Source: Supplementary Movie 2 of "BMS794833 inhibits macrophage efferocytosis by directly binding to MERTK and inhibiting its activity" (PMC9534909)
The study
The authors study MERTK, a receptor tyrosine kinase involved in efferocytosis (the clearance of dying cells by phagocytes), and a small-molecule inhibitor. They also set up a live imaging assay of efferocytosis using macrophages derived from human monocyte cell lines.

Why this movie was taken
It is part of setting up the assay, as the viable-target condition to compare with nonviable (cisplatin-treated) Jurkat cells. Human THP-1 monocytes were differentiated into macrophages with 100 nM PMA for 2 days in a 96-well plate (50,000 per well). Viable Jurkat cells stained with pHrodo Red-SE were then added (200,000 per well). No MERTK inhibitor is mentioned for this movie. Single panel, bright field (grey) merged with pHrodo fluorescence (shown orange). The dye is colourless at neutral pH and fluoresces red in acidic surroundings (about pH 5-6), such as after being swallowed by a macrophage. The methods give one image per hour for 24 h; no clock or scale bar is visible in the frames supplied.

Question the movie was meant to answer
When macrophages are cultured with viable stained Jurkat cells, does pHrodo signal appear, and if so how much, when and where?

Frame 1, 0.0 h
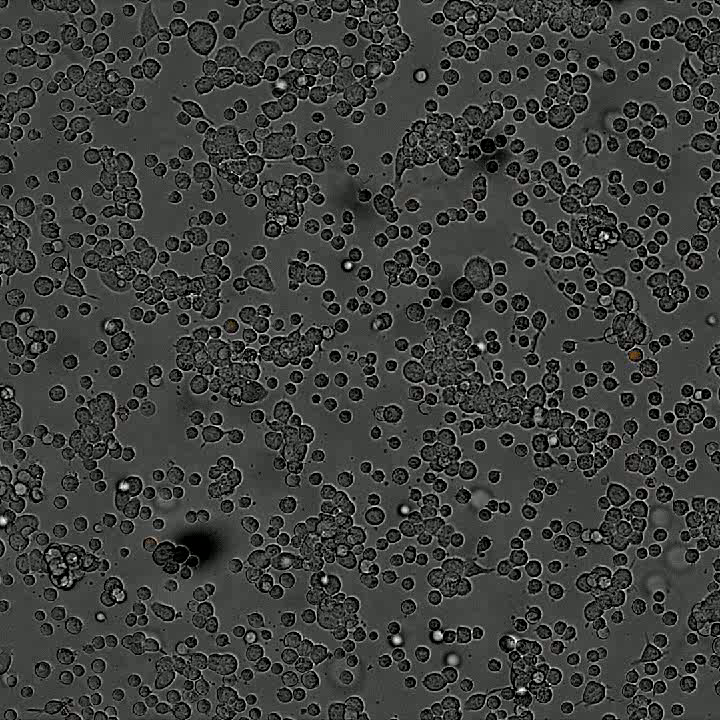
PMA-differentiated THP-1 macrophages have just been given live Jurkat T cells, and the assay asks whether they will swallow targets that should not be advertising death. By size and shape, the larger cells, some spread or teardrop-shaped with thin processes, are probably macrophages; the many small, round, separate cells are probably Jurkats, though rounded THP-1 cells could be mistaken for them.

In efferocytosis generally, a dying cell exposes phosphatidylserine, which Gas6 or protein S bridges to MERTK; the macrophage then rearranges its actin, engulfs the corpse and acidifies the phagosome. Viable cells keep most phosphatidylserine on the inner leaflet and carry inhibitory signals such as CD47, so uptake should be limited. pHrodo, coupled to Jurkat proteins, reports acidification rather than contact or binding.

At this moment almost no target material is in an acidic compartment. Jurkat-sized cells already touch macrophages and sit among their clumps, yet nearly all are dark, so contact alone has not produced signal. Only about three small round cells glow faintly, one of them against a macrophage clump. Their signal seems to belong to whole Jurkat-sized cells rather than to vesicles inside a larger macrophage, so they may be a few damaged, acidified or heavily stained Jurkats; very early uptake cannot be excluded from one frame.

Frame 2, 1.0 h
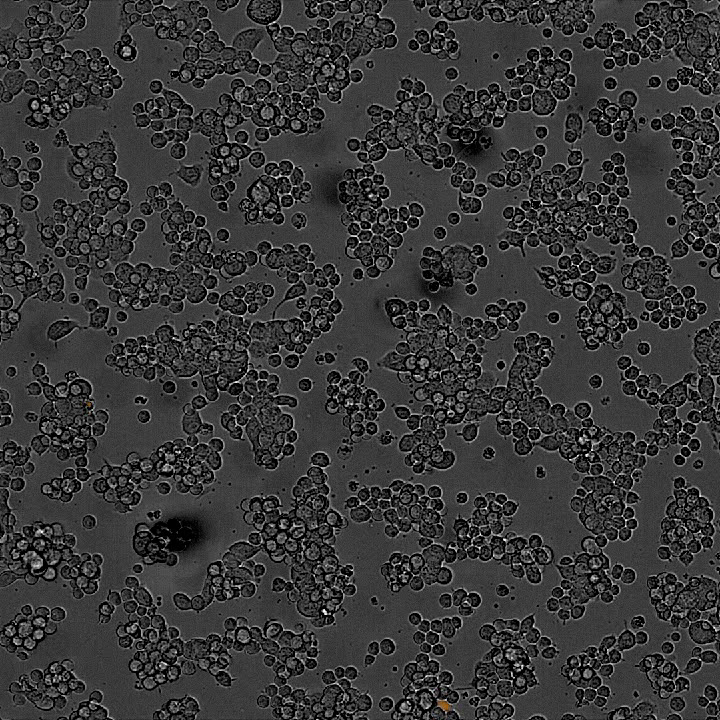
Within the first hour the cells bind to one another far more than they acidify. Most of the previously scattered Jurkat-sized cells now sit in tight clusters, many packed around or on top of larger probable macrophages, leaving cleared spaces between. Active crawling and adhesion probably drive this, perhaps through integrin LFA-1 binding ICAM-1, which leftover PMA could strengthen. Settling and fluid drift may also have gathered cells, and hourly frames cannot separate these.

Despite this much greater contact, pHrodo stays almost silent: only one small speck and one brighter, irregular spot glow, each at a cell clump. Either could be an early phagosome or a damaged Jurkat, since no engulfment is resolved. The three faint cells seen earlier no longer glow where they were; they may have moved or lost signal, so they do not show growing uptake. A few small, knobbly bodies may be dying cells, but they are dark too. So far, adhesion is not leading to widespread acidified uptake.

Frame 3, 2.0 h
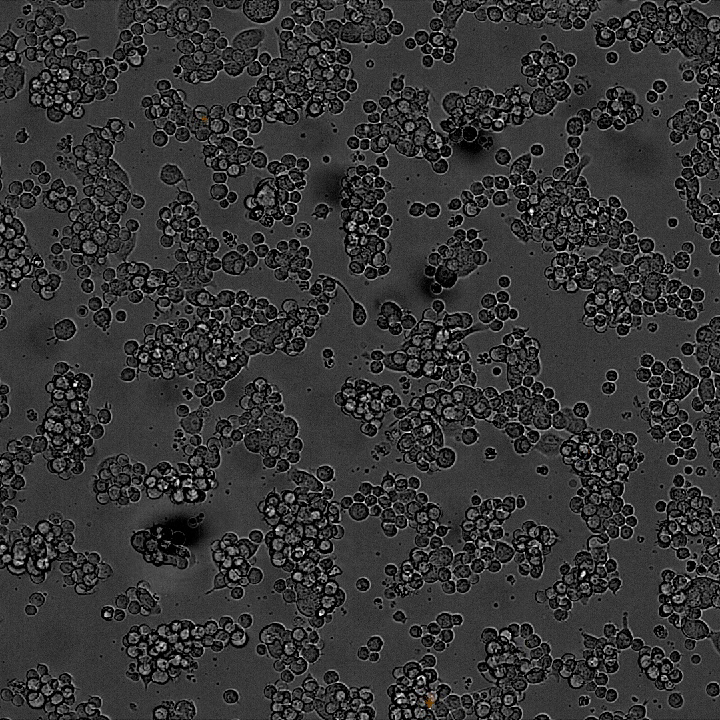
The cells keep pulling together, and contact still is not leading to detectable acidification. Loose fringes of Jurkat-sized cells have been drawn into denser, partly stacked aggregates. In one central clump, a side arm has been absorbed into a compact column, while a neighbouring clump has tightened around its large probable macrophage. Because clumps change shape individually, active adhesion and crawling now look more likely than drift alone. A teardrop-shaped cell now lies in open space with a long tail reaching back to a clump, probably a migrating macrophage whose rear has not yet released.

pHrodo shows only two specks. One lies in the same bottom clump as the brighter spot seen at 1 h and carries about two-thirds of its signal, so it is probably the same object, fading or partly out of focus. The other is new within a clump, while the earlier small speck is gone. One gain and one loss leave total signal no higher, and two frames cannot separate turnover of rare signals from the start of uptake. Knobbly, probably dying bodies persist between clumps and stay dark, so any death here has not visibly led to acidified uptake.

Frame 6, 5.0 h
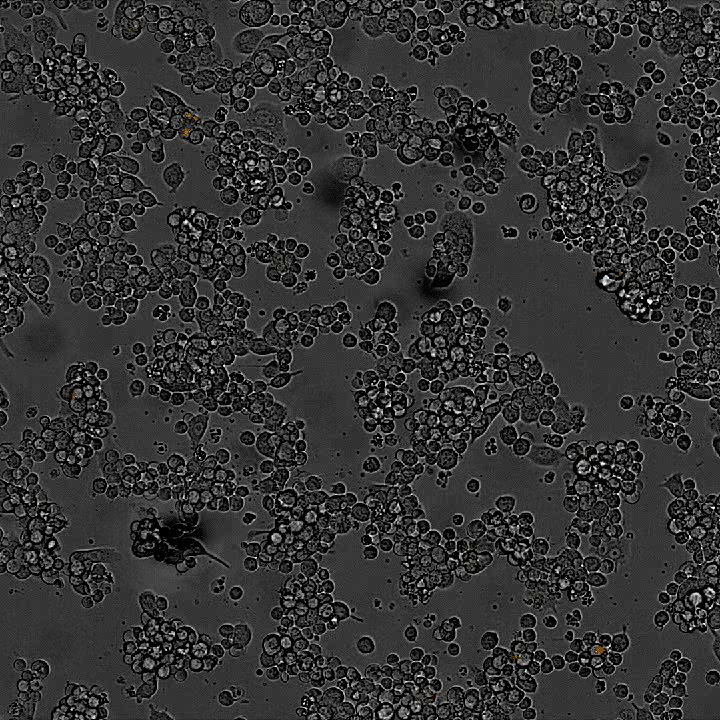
A few cells now hold persistent acidified target material, although most Jurkats in contact with macrophages still stay dark. pHrodo rises from two sites to about five. The upper clump's signal can be followed every hour, and by 5 h has become several specks beside an elongated probable macrophage. The bottom clump's signal also lasts every hour from 1 h, but fades to about a quarter of its first strength by 5 h. Two sites in the lower clumps appear at 4 h and persist, one brightening about threefold. Cell-sized clusters of specks lasting hours fit phagosomes maturing or fragmenting better than passing damage, though engulfment itself is not resolved.

Macrophages are migrating actively. One polarises, extending a broad, thin lamella, probably actin-driven, while its Jurkats end up toward its rear, bound but dark. The long-tailed cell crossed open space and probably became the spindle-shaped cell now beside a neighbouring clump.

Knobbly, probably dying bodies persist; the rare uptake could be of Jurkats dying spontaneously, but the movie cannot show whether the acidified targets were alive.

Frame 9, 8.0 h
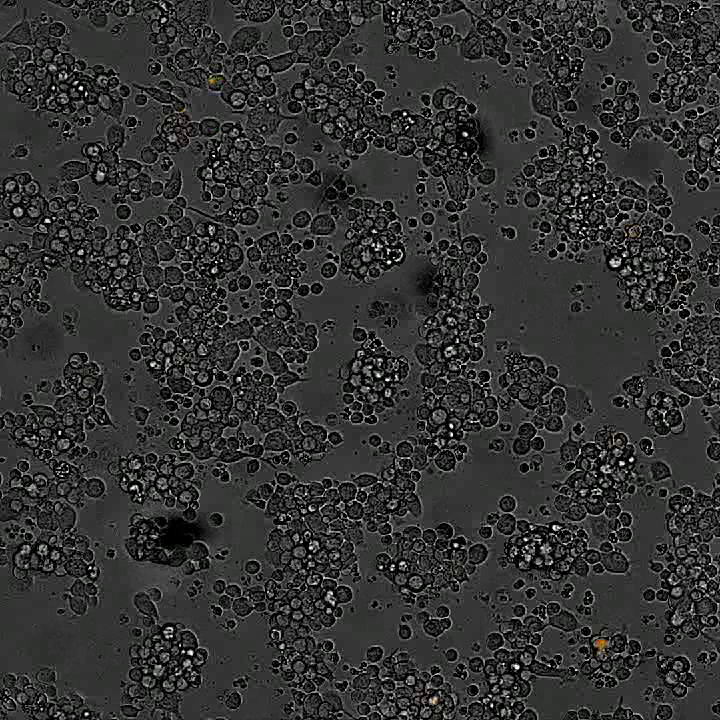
Acidified uptake stays rare and turns over: pHrodo marks about six small sites, but they are not all the same ones. The lower-clump signal that brightened by 5 h stays strong, and more than doubles by 7–8 h, and another near the bottom recovers from its 5 h low, fitting targets held in acidic phagosomes. The upper cluster fades to a faint trace while a new spot appears nearby at 7 h, either fresh uptake or acidified material carried there. One lower site I called persistent is gone by 6 h, and the left-hand site is weak at 7 h and gone by 8 h, perhaps through degradation, movement or focus.

Adhesion can reverse without engulfment. The macrophage with the broad lamella advances into the upper clump, apparently leaving its dark Jurkats near the lower one and narrowing to a thin trailing tail. Another tailed cell shortens and rounds up by 8 h, probably as its rear releases.

Knobbly bodies and fragments become more common between clumps, suggesting spontaneous death is rising. Most remain dark, so the supply of dying targets has not yet produced a matching rise in acidified uptake.

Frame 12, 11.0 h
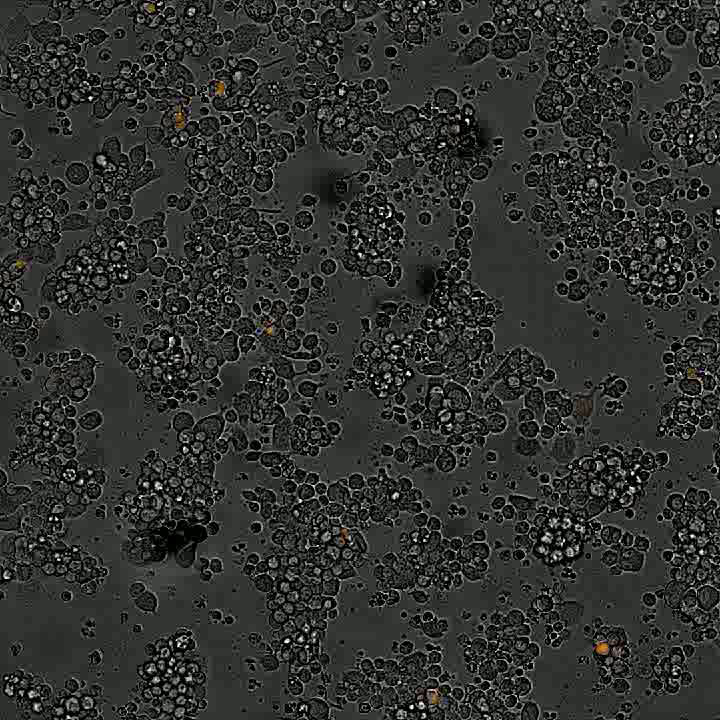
Acidified uptake is now rising slowly rather than just turning over: pHrodo marks about ten sites, up from six, though nearly all Jurkats stay dark despite hours of contact. The bright lower site and its neighbour near the bottom persist, as expected of targets held in phagosomes. The upper cluster, almost faded at 8 h, recovers at 9 h and grows into several brighter specks, so its fading was not final degradation; renewed acidification, further uptake or a focus shift could explain this. Three sites that appear by 10 h persist, but others are seen only at 11 h, while two right-hand signals are lost by 9 h. One flattened, probable macrophage glows weakly, apparently throughout its body, perhaps from many small acidic vesicles, though autofluorescence is possible and coarse colour compression could spread a small spot.

Clumps stay mobile without always fusing: an isolated central aggregate leans toward the neighbouring column and touches it through a few cells, but remains a separate mound. Knobbly bodies and fragments remain abundant, so delayed clearance of spontaneously dying Jurkats is plausible, but the targets' state before uptake is not resolved.

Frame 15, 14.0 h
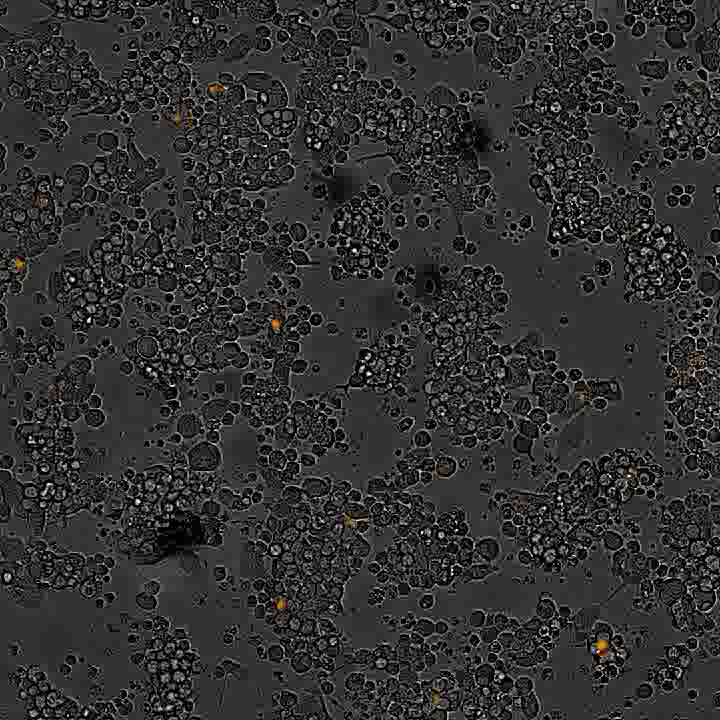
Acidified uptake keeps rising slowly and spreads to more cells: pHrodo now marks about fourteen sites, and total signal is up by roughly half since 11 h, but most new sites are faint. The central-left site brightens by 12 h and stays strong; a site in the lower column emerges faintly at 12 h and is bright from 13 h, fitting a phagosome acidifying over an hour or two. The brightest lower-right target persists, while one of the upper pair and the bottom site peak at 12 h and then dim, and the topmost signal disappears, so loss continues alongside gain.

The weakly glowing macrophage contracts against its clump and keeps its signal every hour to 14 h, slightly stronger than at 11 h. Persistence in one moving cell fits acidic vesicles, but the glow is too faint and too coarsely recorded to show puncta, so autofluorescence is not excluded.

Two raised lower-right aggregates bridge at 12 h and merge into a lower, broader mass, where faint signals appear from 12–13 h. Closer contact may aid uptake, but most Jurkats there remain dark, and delayed clearance of dying cells is equally plausible.

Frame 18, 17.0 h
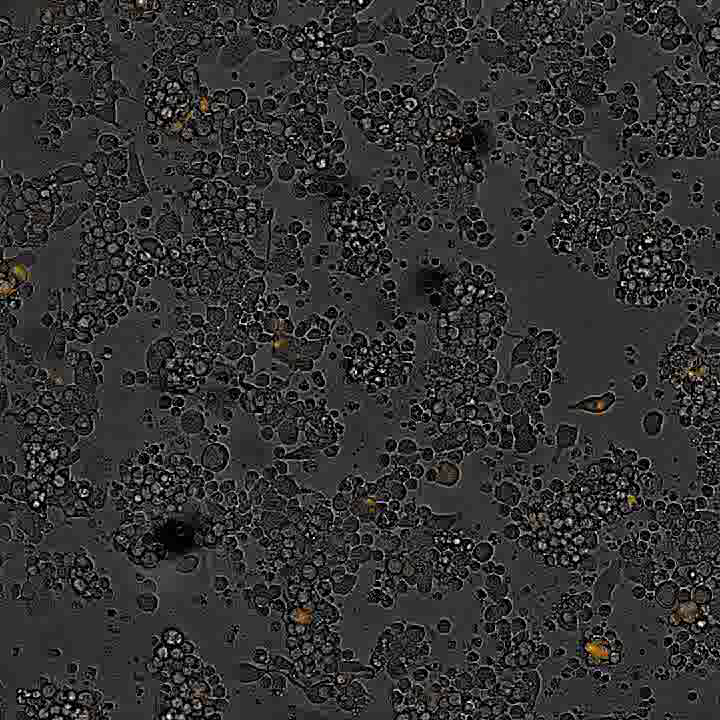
Acidified targets can now be placed inside a macrophage more convincingly. The weakly glowing macrophage followed since 11 h, at the edge of the central-right clump, elongates and frees itself; by 17 h it is an isolated spindle with a bright pHrodo spot within its body. Its total signal rises by more than half between 14 and 15 h, then holds to 17 h, so this cell apparently keeps an acidic phagosome as it migrates, although the swallowing step itself was missed.

Acidified uptake continues its slow rise, to roughly eighteen sites, many of them faint. The left-edge signal expands into two cell-sized patches by 16 h, and a new lower-right site appears at 15 h and broadens. The brightest target spreads into an irregular patch while its total signal grows by about a third, which fits more target material becoming acidic nearby better than contents simply being shared among vesicles. The bottom site fades, so loss continues.

One round cell enlarges and glows increasingly, apparently throughout its body, perhaps from many small acidic vesicles, though a dying, acidified cell would look similar. Most clustered Jurkats remain dark, consistent with selective uptake of a minority, possibly those dying.

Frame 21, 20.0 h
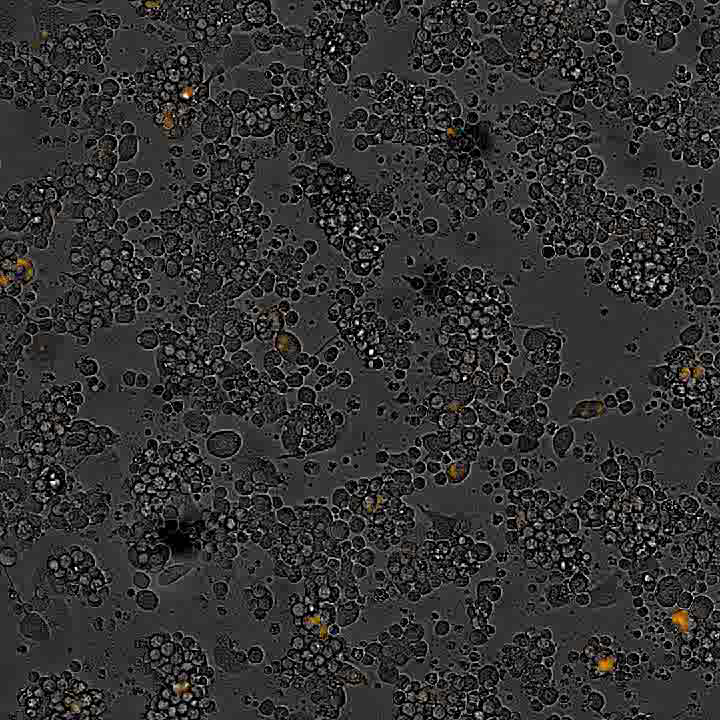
Acidified uptake is still rising, to roughly twenty sites, and total signal is up by about two-fifths since 17 h. The largest gain is at the lower-right site, where a diffuse glow becomes a compact, bright pHrodo patch by 18 h and the total about doubles by 20 h, fitting phagosomes acidifying within hours and perhaps merging. The brightest target draws back into one compact patch with nearly unchanged total signal, so its earlier spread was not progressive breakdown.

The isolated spindle macrophage no longer shows its single bright spot at 18 h and is plumper at 20 h with weaker, more spread signal. Its total falls only by about a quarter, so most acidic material is kept and probably redistributed; focus and coarse colour compression could exaggerate the spreading. It now touches small round cells that remain dark. The round glowing cell shrinks, contacts the clump above, and keeps brightening, with uneven patches by 20 h. That favours acidic vesicles, but a dying cell is still possible.

The merged lower-right aggregate parts into two lobes by 20 h, so its cohesion is reversible. Most clustered Jurkats remain dark.

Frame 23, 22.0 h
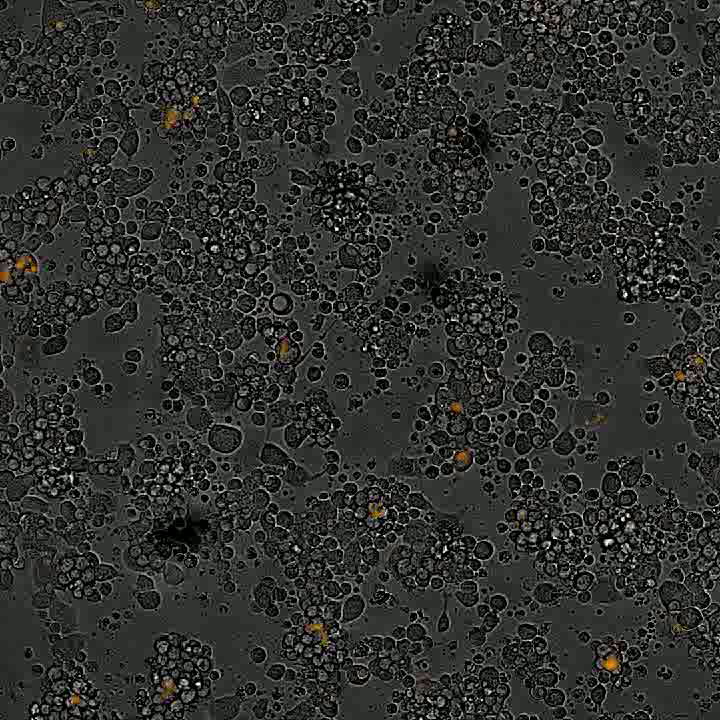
Acidified uptake has levelled off at about twenty sites, with gains in some cells balanced by losses in others. The clearest loss is at the lower-right site: its compact pHrodo patch, bright since 18 h and as strong as ever when it elongates at 21 h, is only a faint trace by 22 h, with about a seventh of the signal left, beside large probable macrophages that remain. So abrupt a drop from its peak could mean loss of acidity, degradation, or target material carried out of focus.

The isolated macrophage can no longer be outlined by 21–22 h, although weak signal persists near its former position at about three-quarters of the 20 h level. It may have flattened, moved or collapsed; video compression smooths the area too much to choose.

In the central-right clump, two signals instead concentrate into compact bright spots and strengthen. One is the round glowing cell, where the signal now lies to one side, which favours acidic compartments over whole-cell acidification. The brightest lower-right target persists, so phagosomes are not turning over in step. Most Jurkats remain dark.

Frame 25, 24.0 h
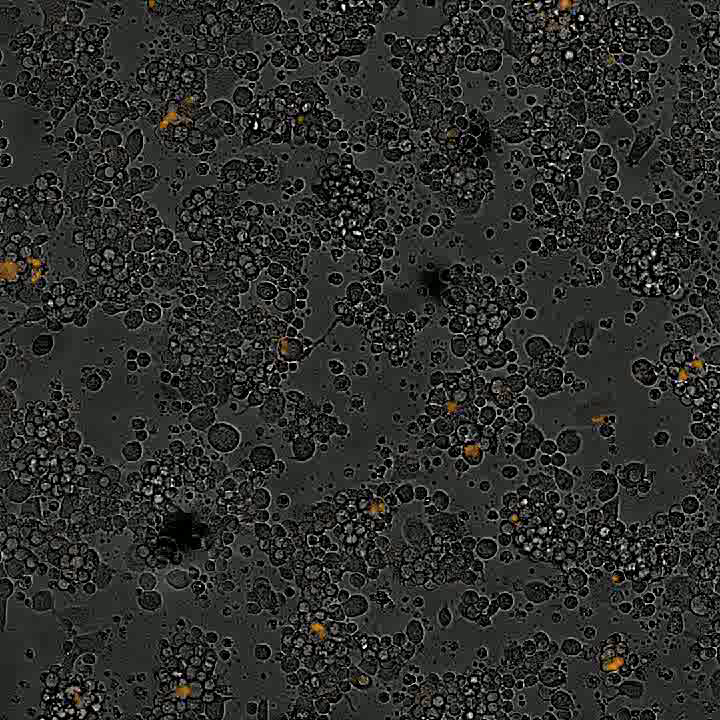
Acidified uptake ends on its plateau: pHrodo marks just over twenty sites at 24 h, total signal regains but does not pass its 20 h level, and most clustered Jurkats remain dark. The plateau still hides change. The brightest lower-right target and the two compact central-right signals persist, while the fading site near the right edge disappears by 23 h. The left-edge group grows by nearly half from 22 to 24 h and a clump at the top of the view brightens strongly, so some macrophages are probably still acidifying targets. A spot on a small cell below the lower-right aggregate appears only at 24 h, so it may be late uptake or a dying, acidified cell.

The central-left signal lies to one side of a large cell whose long, thin process reaches a neighbouring clump, supporting an acidic compartment inside a macrophage. Near the isolated macrophage's former position, signal gathers into a brighter patch from 23 h, but small round cells now crowd there and the macrophage's own fate is unclear. The lower-right lobes rejoin as their stacked cells flatten.

Over the day, macrophages bound many supposedly viable Jurkats but acidified few, slowly. Fragments remain abundant, so spontaneous death could explain much of this uptake; MERTK's role is untested here.

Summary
PMA-differentiated THP-1 macrophages meet supposedly viable Jurkat cells, and pHrodo reports when target material becomes acidic, not when it is touched. Cells bind quickly: by 1–2 h scattered cells gather into clusters, many around probable macrophages, and by 5 h clumps dominate. Adhesion molecules and crawling probably drive this, though settling may help early on. Acidification lags far behind. About three faint cells glow at 0 h, of uncertain origin, and only two spots at 1–2 h, one of which persists. Persistent signal is at about five sites by 5 h, reaches about ten by 11 h and twenty by 20 h, then levels off as some sites grow and one bright one is lost. Signals also fade, move or condense, as expected if phagosomes mature and degrade their contents. One probable macrophage, weakly glowing from 11 h, leaves its clump and at 17 h holds a bright spot within its body. Meanwhile clumps merge, part and rejoin, and small knobbly bodies and fragments accumulate. Most Jurkats stay dark, consistent with macrophages binding many cells but swallowing few, possibly those dying spontaneously.

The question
Yes, pHrodo signal appears, but it is sparse, late and focal. Almost nothing beyond a few faint cells shows at 0–2 h; about five sites glow at 5 h, ten at 11 h, and twenty or slightly more at 20–24 h. Signal lies mainly within clumps, with a few in isolated cells, and most Jurkats remain dark. The movie answers whether, how much, when and where clearly at this level; the 0, 5, 11, 20 and 24 h frames show it. In the companion movie of THP-1 macrophages with nonviable Jurkats, about 40 sites glow by 2 h and displayed signal at 24 h is about 20 times greater, if the display settings match. Nonviable Jurkats alone and U-937 macrophages with viable Jurkats show no detectable signal. So strong signal needs both a macrophage and dying targets, and the sparse signal here is near the low end of the assay. Whether macrophages ate living cells is answered only partly: engulfment is unresolved, target viability is unmarked and there is no viable-Jurkat-only movie. MERTK's role needs other experiments.

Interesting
First, binding is uncoupled from acidification and can reverse: one macrophage apparently left its dark Jurkats by 8 h. Viable Jurkats also clump with U-937 macrophages without any signal. Tethering without an eat-me signal could explain this; CD47 on viable cells is known to restrain engulfment through SIRPα (PMC9947010). I am confident of the uncoupling, less so of the release. Blocking LFA-1/ICAM-1, or CD47, while tracking labelled cells would separate binding from engulfment.

Second, acidic signals last for very different times. A bright lower-right target persists from about 4 to 24 h, while a compact patch nearby, bright at 18–21 h, nearly vanishes by 22 h. Phagosomes may mature or degrade unevenly. Confidence is moderate because focus may change; confocal imaging every few minutes with LAMP1 and a pH-insensitive target dye would test this.

Third, fragments accumulate while mostly staying dark, although uptake plateaus. Death may outpace clearance, or the fragments may be poor targets. Simple saturation of the macrophages is unlikely, since the same cell type reaches far more signal with nonviable Jurkats and is still rising at 24 h. The accumulation is fairly clear; its source is not, though the knobbly bodies resemble cisplatin-treated Jurkats. Annexin V, a viability dye, separate cell labels and viable-Jurkat-only or macrophage-only wells would help.

